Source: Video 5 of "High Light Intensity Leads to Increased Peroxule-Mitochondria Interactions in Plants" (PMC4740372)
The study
The authors image fluorescently tagged organelles in living Arabidopsis thaliana seedlings to examine how peroxisomes and mitochondria behave, and whether they interact, when brief high light is used as a source of oxidative stress. They compare wild type with anisotropy1 (any1), a cellulose synthase mutant with reduced cell wall crystallinity and swollen epidermal cells.

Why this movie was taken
It shows both organelles together in the mutant. It is part of a single cotyledon cell of a double transgenic any1 seedling given 4 min of high light (about 850 µmol per square metre per second). Confocal, one merged panel: mitochondria are green (mitoGFP); peroxisomes are yellow to orange (YFP-PTS1, picked up in both the green and red channels); chloroplasts are blue (chlorophyll autofluorescence, false colour). The printed scale bar is 10 µm. No clock is printed and the frame interval is not stated for this movie. The last frame has a black strip below the image.

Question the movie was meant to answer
After high light, what do peroxisomes look like and do over time in an any1 cell, and how are they placed relative to mitochondria and chloroplasts?

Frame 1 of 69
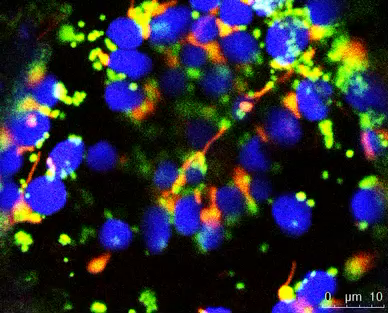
This cotyledon cell keeps its organelles in a thin layer of cytoplasm, with the dark spaces between them probably mostly vacuole. Chloroplasts, peroxisomes and mitochondria share photorespiration: glycolate made in chloroplasts is oxidised in peroxisomes, releasing H2O2 that catalase removes, and the resulting glycine goes to mitochondria. Strong light raises this flux and the load of reactive oxygen. In other work on Arabidopsis, peroxisomes under such stress extend thin tubules, called peroxules, within seconds to minutes, and then may elongate and divide. Organelles normally travel on actin–myosin, often alongside ER. The movie asks how this plays out in any1, whose wall defect swells epidermal cells.

After 4 min of high light, many peroxisomes are already not simple spheres. Several carry a long, thin tail from a rounded body, one tubule runs several micrometres between chloroplasts, and others are moulded into the gaps between chloroplasts. Mitochondria remain small, separate grains, about 1 µm across, many clustered against chloroplasts and along the peroxisomal tubules. The three partners therefore sit close enough for exchange, but confocal overlap does not prove membrane contact. Without a pre-light frame or wild type here, I can't assign these shapes to light or to the mutation.

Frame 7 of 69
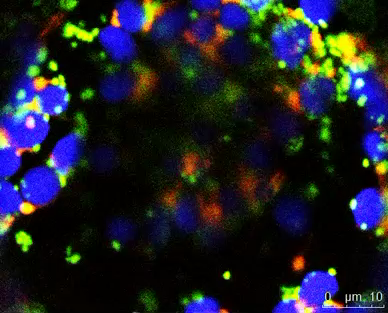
Peroxisomes reshape their tubules and travel from one frame to the next, so the tails of the first frame were transient. The tailed peroxisome beside the chloroplasts near the scale bar leaves them, moving about 5 µm to roughly where its tail tip had been. The tail points ahead of the body until shortly before the end, as if the tubule were drawn along a track and the body followed; an actin–myosin pull is likely, though neither actin nor ER is labelled. Other tailed peroxisomes cross the open cytoplasm on the opposite side too fast to follow between frames, so not every tubule belongs to a docked body.

Among the sharply focused chloroplasts on that side, a straight tubule disappears and a longer process then curves round a chloroplast. The peroxisome's body rounds up while the process thins to a faint thread against the chloroplast, which suggests matrix flowing back rather than complete retraction. The central network also breaks up and re-forms before fading, but the chloroplasts there dim too, so its final loss is at least partly a focus change.

Mitochondria regroup yet stay granular, many still against chloroplasts and peroxisomes. No clear peroxisome division is visible.

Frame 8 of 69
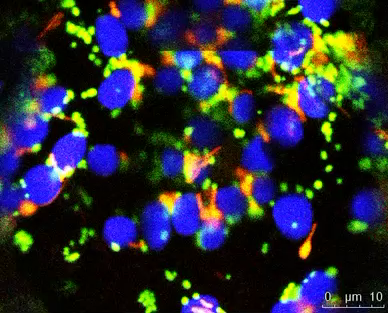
The central peroxisomes had not disappeared. They return here together with their neighbouring chloroplasts, while chloroplasts along the sides of the cell blur, and a sharp break across the top chloroplasts suggests refocusing mid-scan. The earlier fading was therefore mainly a focus change, and what looks new here is mostly cytoplasm coming back into focus, not a burst of activity.

Peroxisomes fill the narrow gaps between these chloroplasts. The forked one, present since the first frame, reappears in the same place with its two arms along facing chloroplasts, so it has stayed anchored while others travelled. It could be one branched peroxisome or several pressed together. Others send out short tubules. The peroxisome that left the chloroplasts near the scale bar, compact before, moves on by another 2–3 µm and now carries a tail about 3 µm long reaching toward another chloroplast. That fits renewed peroxule extension, though the tail may have been out of focus earlier.

Mitochondria remain separate grains, many beside these peroxisomes and others strung in loose rows, probably along cytoplasmic strands.

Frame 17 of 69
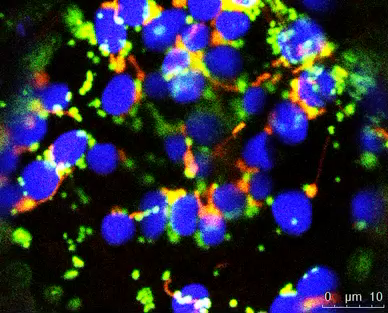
Pulling and anchoring now seem to act together on peroxisomes. The tailed peroxisome first shifts quickly past the nearby chloroplast, then pauses there with its tail still about 4 µm long. By this frame the tail has become a faint thread of roughly 9–10 µm, ending near a row of mitochondria, while the body is small and round. The tail again points along the route, supporting tubule-led movement, with the tip probably pulled along actin or ER while the body is held back or lags.

In the centre, the bulky peroxisome narrows into a slender chain interspersed with mitochondria, and an elongated piece appears apart from it. Faint signal joins them in some frames, so this could be a thinned tubule or separate peroxisomes, and fission isn't established. Another tubule emerges from the peroxisomes between the upper chloroplasts and curves toward mitochondria.

The forked peroxisome stays wedged between its chloroplasts, so movement is selective rather than bulk streaming. Mitochondria remain granular.

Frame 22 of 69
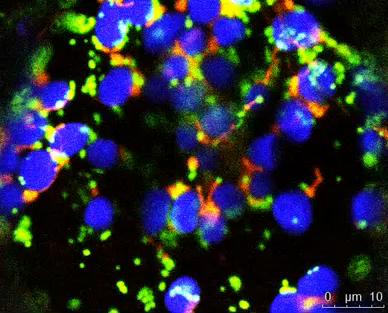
Peroxules turn over quickly here while some peroxisome bodies stay anchored. The long thread near the scale bar shortens by about half within one frame, then kinks beside its chloroplast, so the body did not follow its tip this time. As it shortens, the tubule thickens and the round body becomes less distinct, suggesting membrane and matrix flow back into one short tubule after the tip loses its pull.

In the centre, the peroxisome parts into a compact piece flanked by mitochondria and a tubule that curves round a chloroplast, with mitochondria along it. The gap persists over the last frames, making fission more plausible than before, though an out-of-focus connection could remain.

At the lower chloroplast, a tubule extends and then moves off with mitochondria trailing it, as if sharing a track. Elsewhere a small chloroplast shifts about 4 µm with a peroxisome still at its edge, consistent with tethering. Mitochondria remain granular.

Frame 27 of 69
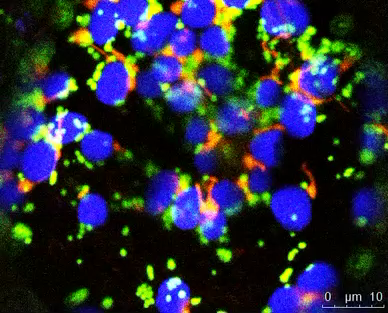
Organelle positioning here combines long-range pulling with retention at chloroplasts. At the upper side chloroplast opposite the scale bar, a short peroxisome wedged between two neighbours lengthens along the farther one over several frames. A bulky end, crowded with mitochondria, then jumps about 3 µm away in one frame, leaving a thin thread of about 4 µm back toward the starting chloroplast. This fits a motor pulling one end while the other stays tethered. Whether the thread joins one peroxisome or links two touching ones is unresolved. Meanwhile, clumped mitochondria spread into a beaded row along the same chloroplast.

The peroxisome near the scale bar regains a fuller, elongated body with a slender tail, about 5 µm in all, so renewed extension follows the earlier retraction without much travel.

In the centre, the compact piece stretches toward the peroxisomes below and then can't be followed, while the curved tubule gives way to a shorter, thicker form. Fission there now looks less secure. The forked peroxisome stays put.

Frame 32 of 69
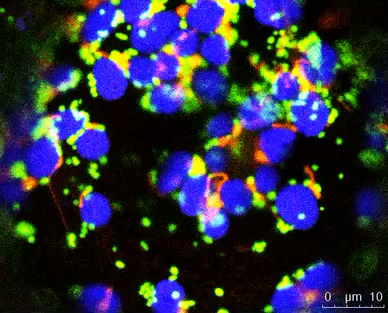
Peroxisomes here throw out very thin peroxules and withdraw them within a frame or two, while their bodies stay docked at chloroplasts. Partway through the interval, a faint thread of about 7 µm appears beyond the small chloroplast on the side of the cell opposite the scale bar, shortens to about 4 µm and then can't be followed. Soon after, the peroxisome lying along the neighbouring large chloroplast shows a short stub that becomes a straight thread of about 8 µm in one frame, ending near a pair of mitochondria. Such straight, rapid growth suggests a tip pulled along actin or ER.

The earlier tethered thread at the upper side chloroplast is lost, leaving a short, thicker strand crowded with mitochondria. Recoil is probable, but its bulky far end blurs at the same time, so loss of focus isn't excluded. The small chloroplast's peroxisome swaps its outward tail for a flattened position along the edge.

Central chloroplasts drift by unequal amounts, about 1–4 µm, carrying their peroxisomes, including the fork, whose arms now enclose a loop. This fits tethering or simple wedging. Mitochondria remain granular and more mobile.

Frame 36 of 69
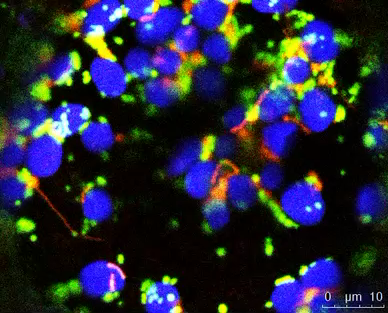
The peroxule anchored beside the large chloroplast opposite the scale bar now persists and roughly doubles, so peroxules are not always withdrawn within a frame or two. It grows from about 8 to 14–16 µm over two frames, reaching mitochondria at the next chloroplast, then stays about 12–14 µm long as its far part swings into a sharp kink, with a mitochondrion at the bend. The tip has probably switched tracks, perhaps at an actin or ER junction. As it lengthens, peroxisomal signal along the anchoring chloroplast's edge fades, which could reflect membrane feeding into the tubule or a focus change.

The lower chloroplast begins to move inward, by about 3 µm. Its short peroxisomal stub first projects outward, then lies as a curved tubule against the chloroplast. The peroxisome near the scale bar draws in its tail and becomes compact. Beside it, two groups of mitochondria join into a continuous band of about 8 µm, an exception to their granular form; close packing or elongation could explain it, and fusion isn't shown.

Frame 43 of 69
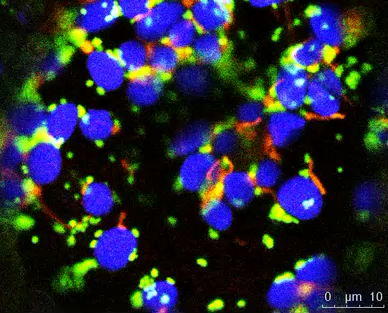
Peroxisomes, mitochondria and one chloroplast now move along shared routes. The lower chloroplast, already moving, shifts about 5 µm more toward the cell interior over several frames. Its curved peroxisome sends a short tubule ahead in the same direction, and clumped mitochondria trail behind. Because the tubule re-forms after the movement began, it need not have started it. A common actin-based pull with tethering is likely, though cytoplasmic flow could carry them together.

As the peroxisomal arc along this chloroplast disappears, a rod about 4 µm long appears ahead of the remaining stub and moves away with a mitochondrion. Fission is plausible here, but no connecting stage is seen, and the rod may have entered focus.

The long peroxule shortens by losing its kinked far part and then bows, as if its tip lost tension. Mitochondria gather along what remains, probably stalling on the same track.

Near the scale bar, the peroxisome extends again along its chloroplast, ending at a mitochondrion. The mitochondrial band shrinks to a clump over two frames, favouring transient packing or stretching over stable fusion.

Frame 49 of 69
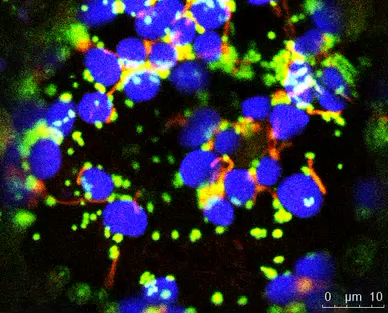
Chloroplast movement and peroxule growth now bring two chloroplasts and a peroxisome together. The lower chloroplast moves another 5 µm or so inward, mostly in the last two frames, and changes outline as it nears the small chloroplast. Its peroxisomal stub still points ahead until it shortens on arrival. This fits the shared pull proposed earlier, though flow remains possible.

The bowed long peroxule straightens and lengthens again, from about 8 to 10–11 µm, now running under the small chloroplast into the narrowing gap. Its tip has probably re-engaged a track. Mitochondria line this gap, while others string out in a spaced row beyond the moving chloroplast, probably along a cytoplasmic strand.

A peroxisomal thread also emerges from the upper chloroplast group toward a neighbouring chloroplast, which shifts 2–3 µm that way; tethering or shared drift could explain it. At the side chloroplast above the scale-bar peroxisome, mitochondria gather on a tubule that was nearly bare. The peroxisome near the scale bar and the central hooked tubule barely change, so remodelling remains local.

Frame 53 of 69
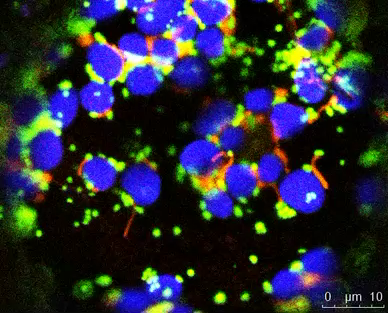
The lower chloroplast keeps travelling inward with peroxisomal tubules at both ends. It moves about 6 µm, nearly half of it in the first frame and little more than 1 µm of it shared drift. It swings round the flank of the small chloroplast while their centres stay about 7 µm apart, so the two remain side by side, although contact between them isn't proved. A thread of 5–6 µm that lay behind it keeps pace, its near end among mitochondria at the chloroplast's rear edge. Being towed by a tether fits better than leading by a pulled tip, though a shared track could do the same. The leading stub flattens against the chloroplast, with mitochondria clustering ahead.

The long peroxule fades over about three frames, leaving peroxisomal signal hugging the small chloroplast. Retraction is likely, but leaving focus isn't excluded.

At the side chloroplast above the scale-bar peroxisome, the mitochondria-lined tubule comes off the edge and now spans to the adjacent central chloroplast. Near the scale bar, a tubule persists with its curved tip at a mitochondrion. Elsewhere the mitochondrial row partly disperses, showing looser, faster positioning.

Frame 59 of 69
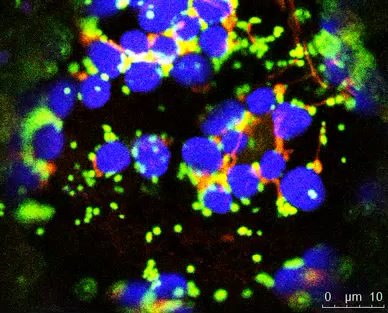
Peroxisomes again trade matrix between body and tubule. Near the scale bar, a fairly thick tubule becomes a round body with a threadlike tail of about 7 µm in a single frame, its far half beaded with mitochondria. This fits a pulled tip thinning the tubule while matrix gathers in the body still held at its chloroplast.

The lower chloroplast drifts about 5 µm farther and the small one, still beside it, follows by 3–4 µm, keeping its peroxisome at its edge. The trailing thread shrinks to a stub within a frame or two, and a thread of 3–4 µm then shows at another part of the edge for a single frame. The chloroplast keeps moving throughout, so it does not need a trailing thread to travel. Actin pull on the chloroplast or cytoplasmic flow remains possible.

Beyond the side chloroplast above the scale-bar peroxisome, long peroxisomal threads come into view, one spanning roughly 15 µm and apparently meeting a fainter side thread. The chloroplast blurs meanwhile, so a focus change may have revealed them, and overlap could mimic branching. In the centre, the hooked tubule now appears as a small loop.

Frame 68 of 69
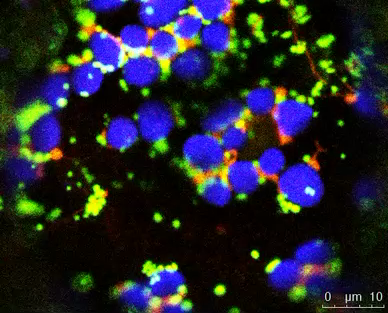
Peroxisomal tethers are being released and drawn in, some of them regrowing at once. Near the scale bar, mitochondria clear from the thread's shaft within a frame but stay beside its tip. When the tip withdraws from them, the thread drops from about 7 to under 4 µm in one frame, extends to about 5 µm again, then retracts to a short tail with a small fork. Letting go of the tip, perhaps from those mitochondria or from a track they share, may have set off the shortening.

The tubule spanning from the side chloroplast to the central group lets go of its central end and rounds up at the side chloroplast, probably as matrix flows back. Within a frame it sends out another peroxule of 4–5 µm. The peroxisomal bridge to the next central chloroplast also parts and becomes compact; fission or retraction could explain this. The central loop persists.

The paired chloroplasts move another 4–6 µm, and the smaller keeps its peroxisome. A very faint 7–8 µm thread recurrently spans from it to a peroxisome at the cell's side, so peroxules can be almost too thin to track. Below, mitochondria arrive and pack into a 5 µm clump with a peroxisome at its edge.

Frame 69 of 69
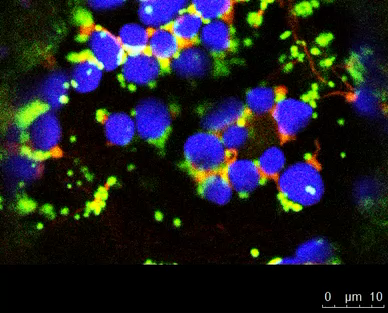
Peroxisomes are still extending and repositioning in the last frame, so remodelling has not stopped by the end of the recording. At the side chloroplast above the scale-bar peroxisome, the rounded peroxisome's peroxule, which had grown faint and short, now reappears as a distinct curved tubule of 4–5 µm reaching toward a gathering group of mitochondria. That fits repeated tip pulling along actin or ER, while the long thread nearby persists as mitochondria beside it regroup.

Mitochondria beside the small chloroplast shift about 4 µm round its edge while the chloroplast moves less than 1 µm. The peroxisome's main body shifts about 2 µm the same way, but a small peroxisomal remnant stays at the lower edge. Its attachment is therefore probably partly mobile rather than fixed at one point. Near the scale bar, the forked tip resolves into a single slender tail, so that fork was brief.

The packed mitochondria loosen into a beaded row of 6–7 µm with the peroxisome near one end, again favouring transient packing over fusion. The central loop stays put. The lowest chloroplasts are lost only because the final scan is incomplete.

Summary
Peroxisomes, mitochondria and chloroplasts share this cell's thin cytoplasm, close enough to exchange photorespiratory metabolites. After high light, peroxisomes behave as deformable, partly anchored compartments. Bodies stay wedged or docked at chloroplasts while thin peroxules extend, kink, retract and re-form, probably as actin or ER pulls their tips. With no clock, times are frame numbers.

Many peroxisomes are tailed at frame 1. One near the scale bar moves about 5 µm by frame 7, docks at another chloroplast, draws out a 9–10 µm thread by frame 17, then retracts and re-extends repeatedly to the end. Opposite it, another peroxule reaches 14–16 µm by frame 34, shortens, regrows and is lost by about frame 53. From frame 34 the lower chloroplast travels inward; it swings round a smaller one by frame 53, and the two then drift together to frame 68 with peroxisomes at their edges. Mitochondria stay mostly granular, clustering and dispersing along tubules and chloroplasts. Peroxisomes are still remodelling at frame 69. The central fading before frame 8 was mainly a focus change.

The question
In this any1 cell after high light, peroxisomes are rounded, tailed, elongated or moulded between chloroplasts, and they repeatedly extend and retract peroxules (frames 1, 17, 36, 53, 69). Most bodies lie against chloroplasts. Mitochondria sit beside bodies, along tubules or at tips, and these associations are often brief: near the scale bar they bead a thread at frame 59, stay at its tip to frame 64, and part from it as it shortens at frame 65. Separation was plausible around frames 22 and 43 but never established as fission.

The movie answers shape, behaviour and placement clearly, but interaction only partly, because proximity is not membrane contact. In the companion low-light movie (S1), peroxisomes are almost all round, with no clear peroxules in the frames compared, and mitochondria are more elongated. That fits a response to light, but the seedling differs, and without this cell before light and a matched wild type nothing can be assigned to light or the mutation.

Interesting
Peroxisomes accompany moving chloroplasts, yet one shifts about 2 µm round its chloroplast between frames 68 and 69, leaving a small remnant, while neighbouring mitochondria shift about 4 µm. This could mean a mobile tether; I am moderately sure of the movement but unsure of tethering. Optical-tweezer pulling, with actin disrupted, would test it.

A peroxule stays 12–14 µm long while its far part kinks at a mitochondrion (frame 36), then loses that part and bows (frame 43). Its tip may switch tracks and lose tension. The shape changes are clear; the cause is a guess. Imaging with actin and ER markers, with and without latrunculin or myosin inhibition, would test it.

Mitochondria form a continuous band of about 8 µm that shrinks to a clump over two frames (frames 36–38), and a later clump loosens into beads (frames 68–69). Packing on a shared track seems likelier than fusion; confidence is moderate. Photoconvertible mitochondrial matrix protein would show whether contents mix, and super-resolution imaging whether members stay separate.

